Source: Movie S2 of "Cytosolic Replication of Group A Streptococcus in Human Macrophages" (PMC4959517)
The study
The authors infect human macrophages and macrophage-like cell lines with GAS and follow the fate of the bacteria inside the cells, using colony counts, fluorescence microscopy, flow cytometry and live imaging.

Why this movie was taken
To follow bacteria in living cells together with a marker of vacuole damage. The cells are U937 (human monocytic line, made macrophage-like with PMA) stably expressing mCherry-tagged galectin 3 (red), which is recruited to damaged vacuoles. The bacteria are wild-type GAS strain M1T1 5448 expressing GFP (green), added at 0.5 per cell. The grey image appears to be transmitted light. Infected cells with only 1 or 2 galectin 3-associated bacteria were chosen for filming. Gentamicin in the medium kills extracellular bacteria. Single panel, live confocal, 63× objective, one image every 20 min. The printed clock (h:min, apparently after uptake) runs from 02:00 to 11:40, although the caption says until 10 h. Scale bar probably 5 µm, as given for stills in the paper.

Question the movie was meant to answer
What happens over time to the bacteria, the galectin 3 signal and the host cell?

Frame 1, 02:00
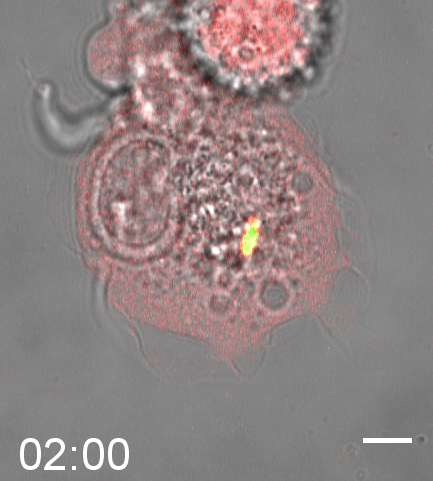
The macrophage has engulfed group A streptococci and is holding them in a compartment whose membrane is already damaged. Normally a phagosome fuses with endosomes and lysosomes, acidifies and digests its contents, which requires a sealed membrane. GAS can breach it: in another human macrophage line the pore-forming toxin streptolysin O perforates the phagolysosome enough to let proteins through [PMC11237432]. Galectin 3 reports a breach here: this cytosolic lectin binds sugars that normally face the vacuole lumen, so it concentrates only where they become exposed. Damage could lead to repair, autophagic capture and killing, or to bacterial growth in a leaky vacuole or the cytosol. Because gentamicin kills bacteria outside, sustained growth here would have to be intracellular.

At 2 h, a single GFP-positive group about 4 µm long, probably a short chain or a few cocci, lies in the granular cytoplasm beside the nucleus. Galectin 3 coats it along its whole length at a similar level, about four times that of the cytosol, so the damaged membrane still surrounds most or all of the group. The clear round vacuoles nearby lack galectin 3 enrichment, suggesting local injury. The host looks viable: spread, with thin peripheral extensions, a well-outlined nucleus and diffuse galectin 3 in its cytoplasm. The adjoining rounded cell has brighter galectin 3 throughout, perhaps from greater thickness or expression, and shows no obvious bacteria.

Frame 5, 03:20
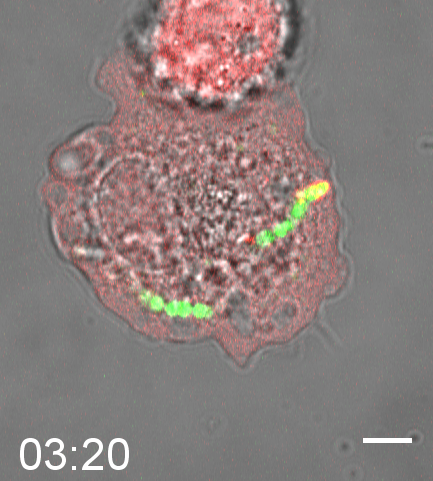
The streptococci are multiplying inside the macrophage and probably growing out of the damaged vacuole into the cytosol. Total visible chain length rises from about 4 to 18 µm in 80 min, roughly two doublings. Most of that gain comes by 02:40, when about 13 µm is visible, so cocci entering the optical section probably inflate the early rate.

By 02:20 the bacterial group extends beyond its galectin 3-rich end, with only a small galectin 3 patch at its other tip. Another small galectin 3 patch appears about 5 µm away without visible bacteria and is gone by 02:40, perhaps a damaged endosome or a vacuole fragment. By 02:40 the bacteria form a long chain with galectin 3 concentrated at its ends, and by 03:00 two chains are separate, the one nearer the nucleus without galectin 3 enrichment. At 03:20 the other chain still carries a galectin 3 cap at its outer tip, probably the remnant of the original vacuole, and a small patch lies by its inner end. Missing galectin 3 alone could also mean an intact vacuole, but outgrowth from the marked end favours escape. GAS is non-motile, so growth and host movement probably spread the chains apart.

The host remains spread, with an active margin and diffuse cytosolic galectin 3, so damage has not yet visibly killed it.

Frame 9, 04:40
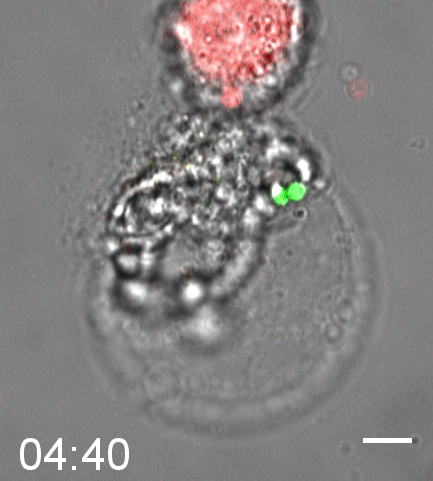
The streptococci lose their marked vacuole and spread around the host nucleus, and the macrophage then dies lytically: by 04:40 its plasma membrane is leaky enough to release cytosolic protein. The galectin 3 cap is gone by 03:40, through breakdown of the vacuole remnant or movement out of the section. Beaded chains in transmitted light, only partly GFP-positive, total about 45 µm then and 55 µm at 04:20. That triples the 03:20 length in an hour, close to the earlier pace, although chains entering focus contribute. One strand of about 20 µm curves around the nucleus and sharpens its outline, while the nucleus itself changes little in size. A galectin 3 spot less than 1 µm wide lies on this strand at 04:20, so at least one damaged membrane patch remains.

The host withdraws its ruffled margin by 04:00 and is smooth and round at 04:20, still holding its diffuse galectin 3. Within the next 20 min that pool vanishes, organelles and nucleus collapse together, and a membrane balloon about 31 µm across forms. The neighbour keeps its galectin 3, so bleaching is not the cause. Such swelling fits pyroptosis or toxin-driven necrosis, which these images cannot separate. Only two GFP-positive cocci are in focus at 04:40, but blurred chains lie against the collapsed cytoplasm. Lysis should now expose bacteria to gentamicin.

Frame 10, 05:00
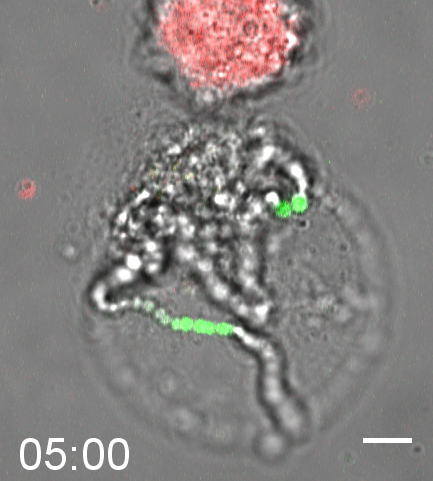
The dead macrophage's membrane ghost still encloses much of the streptococcal population, so lysis has opened the cell without yet dispersing its bacteria. A long chain now crosses the balloon: about six cocci with strong GFP continue on both sides as a beaded strand in transmitted light, roughly 30 µm in all. One end comes close to the balloon's edge, but escape through it is not clear. Growth in 20 min need not explain this length: beaded strands of about 20 µm were already present before lysis, so the chain probably uncoiled or shifted into view as the cytoplasm gave way. All the chain that can be traced comes to about 60 µm, little more than the 55 µm seen just before lysis.

Strong GFP shows that some cocci retain the protein, not that they are alive; gentamicin could enter a permeable ghost. Bare chains no longer reveal vacuole status, since the host has lost its galectin 3 pool. The balloon enlarges slightly, from about 31 to 32 µm across, while the nuclear outline breaks up. The neighbour retains galectin 3 and extends membrane ruffles, so death remains confined to the infected cell.

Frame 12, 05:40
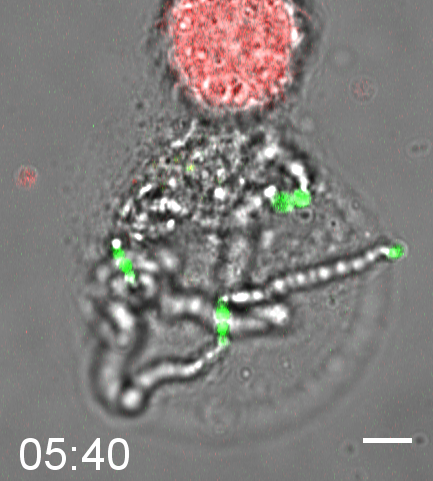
The streptococcal chains swing widely inside the dead macrophage, because little cytoplasm remains to hold them, and one pushes the limits of the ghost. At 05:20 a chain runs 4 to 5 µm beyond the ghost's rounded outline and out of the field. It may have poked through the leaky membrane or stretched it into a narrow sleeve; the out-of-focus image cannot separate these. By 05:40 no chain lies there. Instead a beaded segment about 18 µm long, perhaps the same one swung aside, stretches across the ghost to its opposite margin, with more chains folded behind it. The membrane appears drawn toward this chain's tip, so the chain is probably tenting it.

Visible chain now totals about 80 µm, against about 60 µm at 05:00. Refocusing and uncoiling could explain much of that, and the pace before lysis would have doubled it, so any continuing growth is probably slower. GFP now marks different short stretches of continuous strands, which suggests that many bare-looking cocci simply lie outside the confocal section. If division continues at all, gentamicin has not yet reached or killed every bacterium.

The neighbour withdraws its ruffles and rounds up but retains galectin 3. Its rounding could be stress or ordinary shape change; it shows no visible infection or lysis.

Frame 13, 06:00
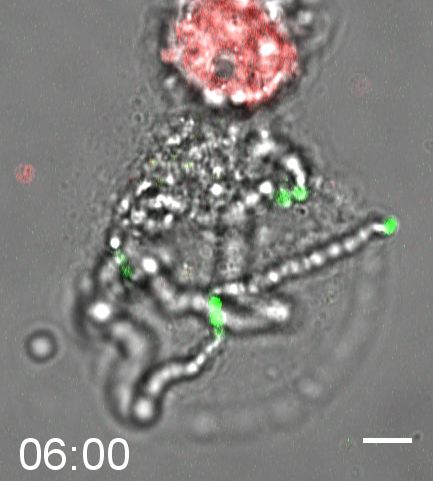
The streptococcal chains mostly shift and bend inside the ghost, with little net growth. From its GFP-positive bend to its tip, the long segment measures about 18 µm before and 19 µm now. The early pace of about one doubling per 40 min would predict about 25 µm, so division has slowed sharply or stopped in this segment. Gentamicin entering the leaky ghost or loss of host nutrients could slow division, although a tilted chain would hide some added length. Cocci at the tip and bend keep strong GFP, so they have not obviously lysed. Those near the collapsed cytoplasm look dimmer, perhaps from a focus shift.

The segment swings by several degrees while its tip stays at the ghost's margin, with no clear breakout.

The neighbour becomes irregular again, with membrane projections and a vacuole that excludes galectin 3, probably a macropinosome. Its rounding was therefore reversible, and its retained galectin 3 argues against lysis.

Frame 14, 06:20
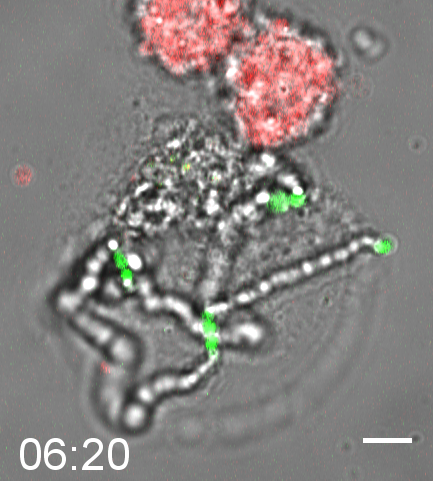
The streptococcal chains are still rearranging inside the ghost, with no measurable growth in the one segment that can be followed. From GFP-positive bend to tip it stays about 19 µm long while shifting sideways by roughly 2 µm. Toward the ghost's opposite side, another chain folds into a sharper corner that juts outward. Growth elsewhere could buckle it that way, but so could movement or refocusing, so slow division remains possible. Cocci beside the collapsed cytoplasm are bright again, supporting a focus shift rather than GFP loss at 06:00.

Two galectin 3-expressing cells now lie where one was visible. Each is smaller than the earlier cell, and the 05:40 rounding would fit mitosis, but no cleavage was captured and PMA usually stops U937 division. A second cell moving in from outside the field is at least as likely. One cell now abuts the dead macrophage near GFP-positive cocci, perhaps to scavenge its remains, but no engulfment is visible. Both keep diffuse galectin 3, without clear recruitment to damaged vacuoles.

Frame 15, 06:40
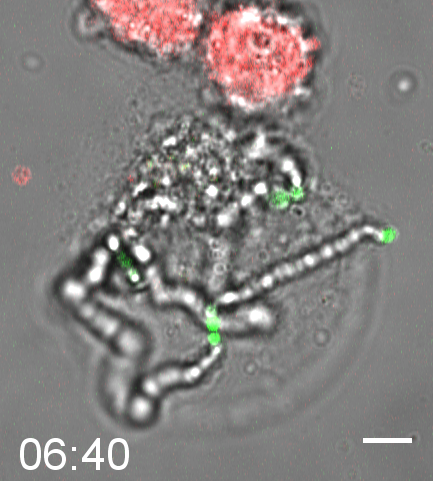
The dead macrophage's ghost still holds its streptococcal chains, and bacterial growth appears slow or stalled. The segment that can be followed from GFP-positive bend to tip stays at about 19 to 20 µm for a third interval, whereas the early pace would have added several micrometres in each. The linked chains shift together by about 1 µm and keep almost the same folds, so this looks like passive drift of a tangled network rather than buckling by rapid growth. The segment's tip keeps the slight kink it had at 06:20, perhaps from resistance where the ghost's membrane meets it, but no breakout is clear. Cocci at the tip and bend keep strong GFP; the dimmer stretches elsewhere could be a focus change.

The neighbouring macrophage that abutted the ghost has pulled back by roughly 4 µm, leaving a gap without visibly taking up bacteria. This weakens the scavenging idea. Both neighbours keep diffuse galectin 3, with no sign of lysis or new vacuole damage.

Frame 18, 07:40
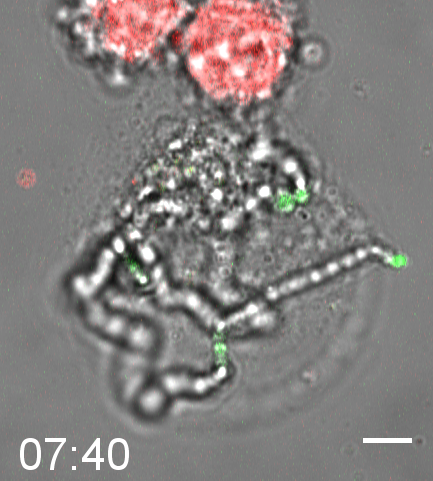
The streptococci have effectively stopped lengthening their chains inside the dead macrophage. The segment from GFP-positive bend to tip is still about 20 µm long after a full hour, in which the early pace would have nearly tripled it. Focus or tilt alone is unlikely to hide that much growth. Gentamicin entering the ghost or nutrient loss could explain the arrest; the frames cannot separate them, or tell dead cocci from dormant ones. GFP persists in the tip cocci, so they have not obviously lysed. It weakens at the bend only at 07:40, which could be refocusing.

The chains move slowly and steadily as a linked tangle: the tip swings about 2 µm, still at the end of a tented-out stretch of ghost membrane, with no clear breakout. Its membrane therefore seems to yield without visibly tearing.

The neighbours are still motile and keep diffuse galectin 3. One retreats by 07:00, then advances by 07:20 and stays close to the debris, so scavenging remains possible, but no uptake is visible.

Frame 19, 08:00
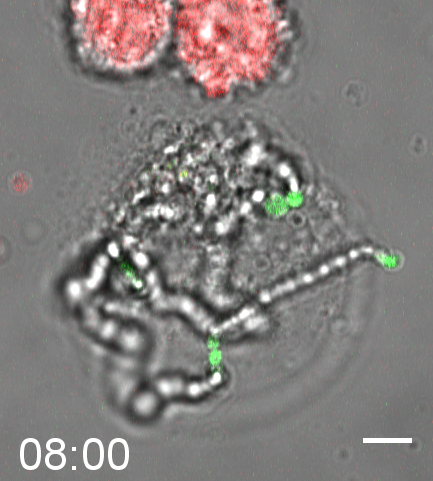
The streptococci stay arrested in the ghost, and the tangle now barely moves. The segment from GFP-positive bend to tip is still about 19 µm long, and the surrounding folds keep their angles. Most of the roughly 1 µm displacement is stage drift shared by nearby debris, so some of the small shifts read earlier as chain movement may have been drift too.

GFP is strong again at the bend, supporting refocusing at 07:40 rather than loss of protein. The cocci beside the collapsed cytoplasm also shine brighter. One GFP-positive body there is about 2 µm wide, larger than a typical coccus of about 1 µm; it could be swollen by gentamicin or wall stress, or be several overlapping cells. Retained GFP shows intact envelopes at most, not viability.

The nearer neighbour draws back from the debris, leaving a clear gap, without visible uptake. The other smooths its ruffled edge. Both keep diffuse galectin 3, so neither shows lysis or recruitment to damaged vacuoles.

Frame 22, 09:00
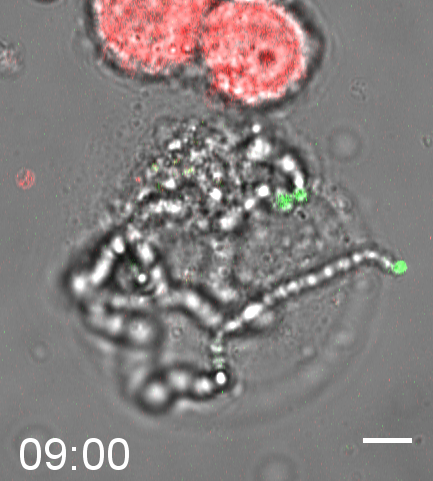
The streptococci remain arrested: the segment from bend to tip still measures about 19 to 20 µm, now two and a half hours without clear lengthening. The tangle largely keeps its folds; only the far loop shifts by about 1 µm late in the interval, with a focus change that makes active movement uncertain. GFP dims at several sites at 08:20 and recovers by 08:40, which points to focus. It then weakens at the bend while the tip stays bright. The bend's recovered signal at 08:40 is only about half that at 07:20, whereas the cocci beside the debris are undiminished, so the bend may be tilting out of the section or slowly losing GFP. The wide body beside the debris also looks smaller at 09:00, so its apparent size depends on the section, weakening the swelling idea at 08:00. Arrested and dead cocci still look alike here.

The neighbouring macrophages press together by 08:40 and become smoother and rounder. By 09:00 the nearer one extends a faint galectin 3-containing protrusion toward the debris, probably probing it, but no uptake is visible. Both retain diffuse galectin 3, so neither shows lysis. The ghost stays in place with no clear bacterial breakout.

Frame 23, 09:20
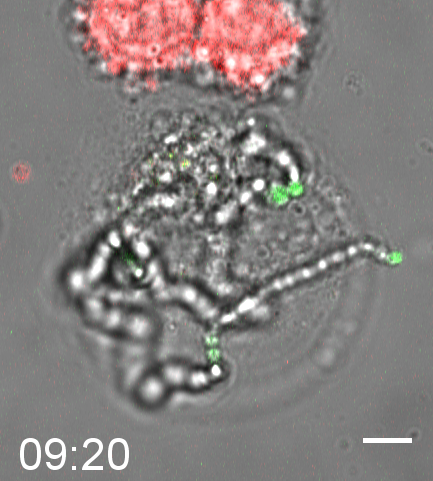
The streptococci remain arrested and their network moves as one unit. The bend-to-tip segment is still about 20 µm long and its folds keep their angles, while nearby debris shares most of the roughly 1 µm shift, so this is largely stage drift. GFP returns in two cocci at the bend and faintly inside the far loop, so part of the dimming at 09:00 was focus. The bend regains only about half of its 08:40 signal, so its cocci are gradually tilting away or losing protein. Some envelopes still hold GFP, but that does not show whether these cocci could divide again.

The neighbouring macrophages change more. Their smooth outlines become ruffled and irregular, so the rounding at 09:00 was reversible, as it was earlier. The nearer cell has withdrawn its faint protrusion and drawn back about 1 µm beyond the drift, without visible uptake, so the contact looks like brief probing. Both cells keep diffuse galectin 3. A few flecks in the dead cell's debris show in both fluorescence channels, so they are probably autofluorescence rather than galectin 3 on bacteria.

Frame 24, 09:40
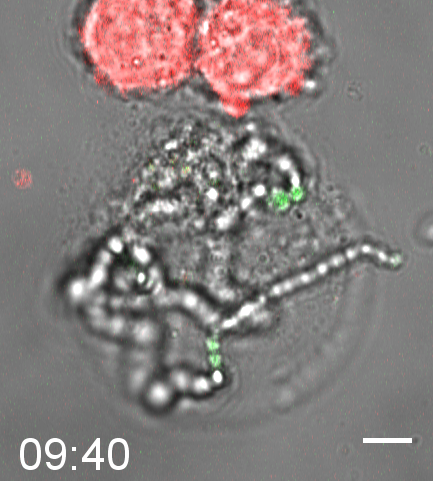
The streptococci remain arrested: the bend-to-tip segment is still about 20 µm long, and most folds move only with the stage drift. The far loop shifts nearly 1 µm more, too little to show growth. GFP dims clearly in the tip coccus while the bend keeps its signal. The same coccus turns brighter in transmitted light, as it did when GFP dimmed at 08:20, so it has probably tilted out of the confocal section rather than leaked its GFP.

The neighbouring macrophages round up again, and the nearer one pushes a blunt protrusion, about 3 µm wide and 2 µm long, up to the edge of the debris. Galectin 3 fills it evenly and organelles are not obvious, which fits a bleb or a lobe-like pseudopod full of cytosol rather than recruitment to a damaged vacuole. This renewed approach keeps scavenging possible, but no bacterium or debris is visibly engulfed. Both neighbours retain their cytosolic galectin 3, so neither has lysed.

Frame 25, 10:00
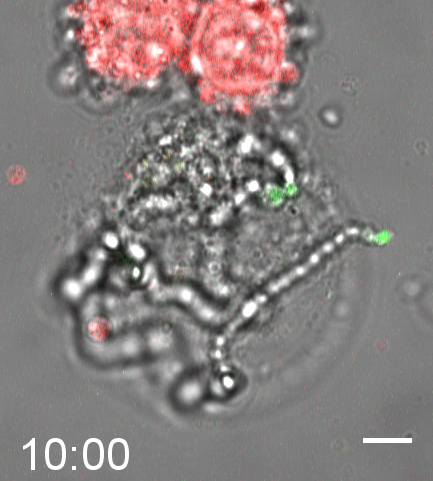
The streptococcal network rearranges inside the ghost after hours of near stillness, but without clear growth. The followed segment is still about 20 µm from bend to tip, yet it swings roughly 10°, carrying its tip about 2 µm beyond the drift shared by the debris. The far loop opens and its lower fold shifts toward the bend. Released tension, as ghost or debris attachments give way, could cause this; slow growth in the out-of-focus loop could too. The tip coccus regains strong GFP, so its dimming at 09:40 was a focus or tilt effect, not leakage. The bend, in contrast, loses all detectable GFP although its cocci are sharp beads in transmitted light. The swing may have tipped them out of the confocal section, or their declining signal may finally have leaked away.

A round galectin 3-containing body about 2 µm wide appears beside the far loop. It resembles one already lying outside the ghost, so it is probably a shed cell fragment that drifted in, not recruitment to bacteria by a dead host.

The neighbouring macrophages now carry many rounded, bleb-like protrusions, some poor in galectin 3. This could be renewed ruffling or early stress; both retain cytosolic galectin 3, so neither has lysed, and no uptake is visible.

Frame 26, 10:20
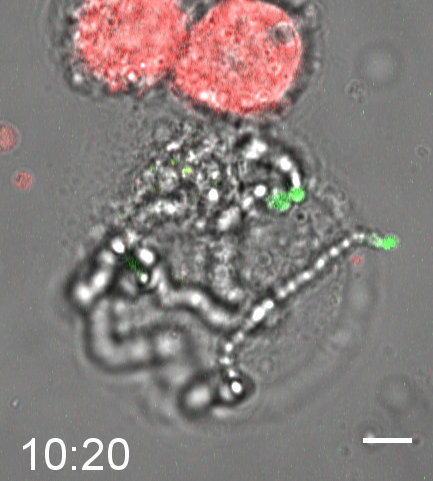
The streptococcal network settles again without growing. The bend-to-tip segment is still about 20 µm long and keeps its new angle, moving with the roughly 1 µm stage drift shared by the debris. The swing seen at 10:00 was therefore a brief step to a new resting position, which fits released tension better than sustained growth. GFP brightens in the tip cocci and those beside the debris, so these envelopes still hold protein, though focus could explain the increase. The bend still shows none even in this well-focused frame, so its loss is not a one-frame flicker.

The galectin 3-containing body beside the far loop is gone, supporting a loose cell fragment that drifted past rather than recruitment to bacteria.

The neighbouring macrophages have lost most of their bleb-like protrusions and become smooth, with the nearer cell broader in this section. This reversibility weakens the early-stress reading. The nearer cell has a peripheral vacuole that excludes galectin 3, probably an undamaged macropinosome. Both retain diffuse galectin 3, and no uptake of bacteria or debris is visible.

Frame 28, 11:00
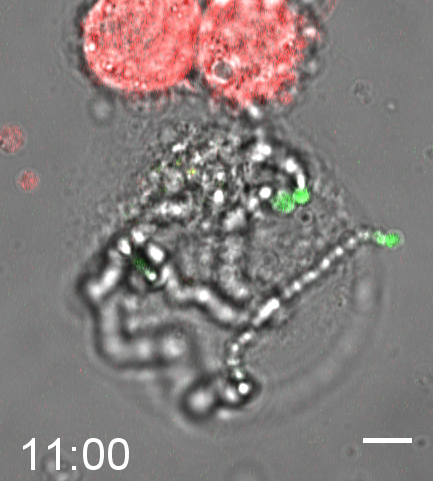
The neighbouring macrophage nearest the dead cell is probing its remains and may now be touching a piece of debris or a coccus. It contracts and points a galectin 3-containing tip at the debris by 10:40, then frays into ruffles on that side by 11:00. A bright body about 1.5 µm long, with a fainter one beyond it, now fills the gap between its edge and the curved chain beside the debris. A smaller bright bead lay in this gap at 09:00 to 09:40, so it may be the same loose particle, now pulled toward the cell; it lacks visible GFP, so even its bacterial identity is uncertain. This keeps scavenging possible, but no uptake is visible. A galectin 3-excluding vacuole lies near the probing edge, without a clear galectin 3 rim, so it is probably an undamaged macropinosome. The other neighbour becomes smoother, and both retain cytosolic galectin 3.

The remaining streptococci stay arrested: the bend-to-tip segment is still about 20 µm, and the folds shift by no more than about 1 µm. GFP beside the debris dims at 10:40 and recovers, again consistent with focus rather than leakage. The bend has now shown no GFP for an hour while the tip stays bright.

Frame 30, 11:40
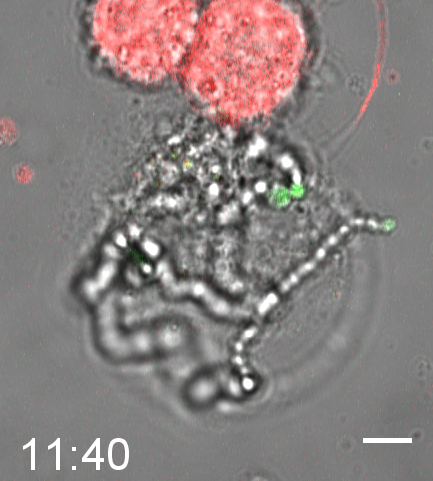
The neighbouring macrophage closes in on its dead neighbour's remains, but scavenging is still not shown. It rounds up and smooths by 11:20, then presses a fuzzy, galectin 3-containing edge against the debris by 11:40. The bright body in the gap shrinks to a faint spot and disappears at this contact; the cell could have covered, displaced or engulfed it. A small compartment near the contact now has galectin 3 across it, where a vacuole excluded the probe at 11:20. This could be early membrane damage or cytosol overlying a vacuole that left focus; no GFP-positive bacterium lies there. A thin galectin 3-containing arc beside the cell may be the edge of a membrane sheet or balloon, of uncertain origin.

The streptococci stay arrested: the bend-to-tip segment remains 20 to 21 µm, though its tip swings by about 1 µm. Beyond its kink, the last 2 to 3 µm of this chain now lie outside the line where the ghost's outline meets it, so the tip may have poked through or sit in a tight membrane sleeve. Tip GFP weakens and stays weak for two frames while the coccus brightens in transmitted light, which favours tilt or defocus over leakage. The bend still shows no GFP.

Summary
Human macrophages normally kill streptococci in sealed, acidifying phagosomes. At 02:00, galectin 3 coating a bacterial group about 4 µm long shows that this compartment's membrane was already breached. By 03:20 the bacteria had reached about 18 µm of visible chain, and one chain near the nucleus lacked galectin 3 enrichment, probably because it had grown into the cytosol. The last galectin 3 cap on the vacuole remnant disappeared by 03:40, though a small spot lay on a strand beside the nucleus at 04:20. By then beaded chains totalling about 55 µm ran around the nucleus and along the cell margin. The host withdrew its margin by 04:00, rounded by 04:20 and had lysed by 04:40, losing its galectin 3 while the neighbour kept its own. A membrane ghost about 31 µm across remained around a folded network of chains. Visible chain totalled about 80 µm at 05:40 and still about 80 µm at 11:40, and the segment that could be followed stayed near 20 µm, so growth had nearly or entirely stopped. One chain extended 4 to 5 µm beyond the ghost's outline at 05:20, and another tip lay slightly beyond it at the end, but no bacteria visibly dispersed. Neighbouring macrophages repeatedly approached the debris without visible uptake or lysis.

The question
The movie answers the question partly. In this cell, bacteria in a galectin 3-marked, damaged vacuole were not cleared: they multiplied (02:00 to 04:20), the galectin 3 signal split into remnants and its main cap vanished (02:40 to 03:40), and the host then lysed (04:20 to 04:40). Gentamicin makes intracellular replication the best reading of the early growth. Escape into the cytosol is likely but not shown, because absence of galectin 3 could also mean an intact vacuole. The movie cannot show that the bacteria caused the death, or by which pathway. It follows one infected cell, without an uninfected or toxin-mutant comparison, and bacterial viability after lysis remains unknown.

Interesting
1. Growth stalls after host lysis. Chain length tripled in the hour before 04:20, but at most rose by half from then to 05:40 and did not rise afterwards. In the study's other movie (S1), GFP-positive area grows about ninefold in the intact host (04:40 to 07:00), then shows no net growth once membrane ghosts are visible (from 09:00). The intact host may have supplied nutrients and shelter from gentamicin. Confidence is good for the arrest, low for its cause. Washing out gentamicin before lysis and adding a viability dye would test it.

2. GFP marks only short stretches of continuous chains. Focus explains much of this: when GFP dims at the tip, the same coccus brightens in transmitted light, and the signal returns. The bend behaves differently: its signal falls step by step from 07:20 and is absent from 10:00 to the end, while cocci beside the debris stay bright. Tilting out of the section or leakage from dying cocci could do this. Confidence is moderate for focus in general, low for the bend; z-stacks with a wall stain and a viability dye would test it.

3. Chains surround the host nucleus and the cell rounds before lysis, then the ghost lasts seven hours. Pyroptosis or direct streptolysin O injury could do this; purified toxin causes both direct killing and pyroptosis in mouse macrophages [PMC3717772]. The sequence is clear, the mechanism unknown; gasdermin D knockout, streptolysin O-deficient GAS and a membrane-impermeant dye would separate them.

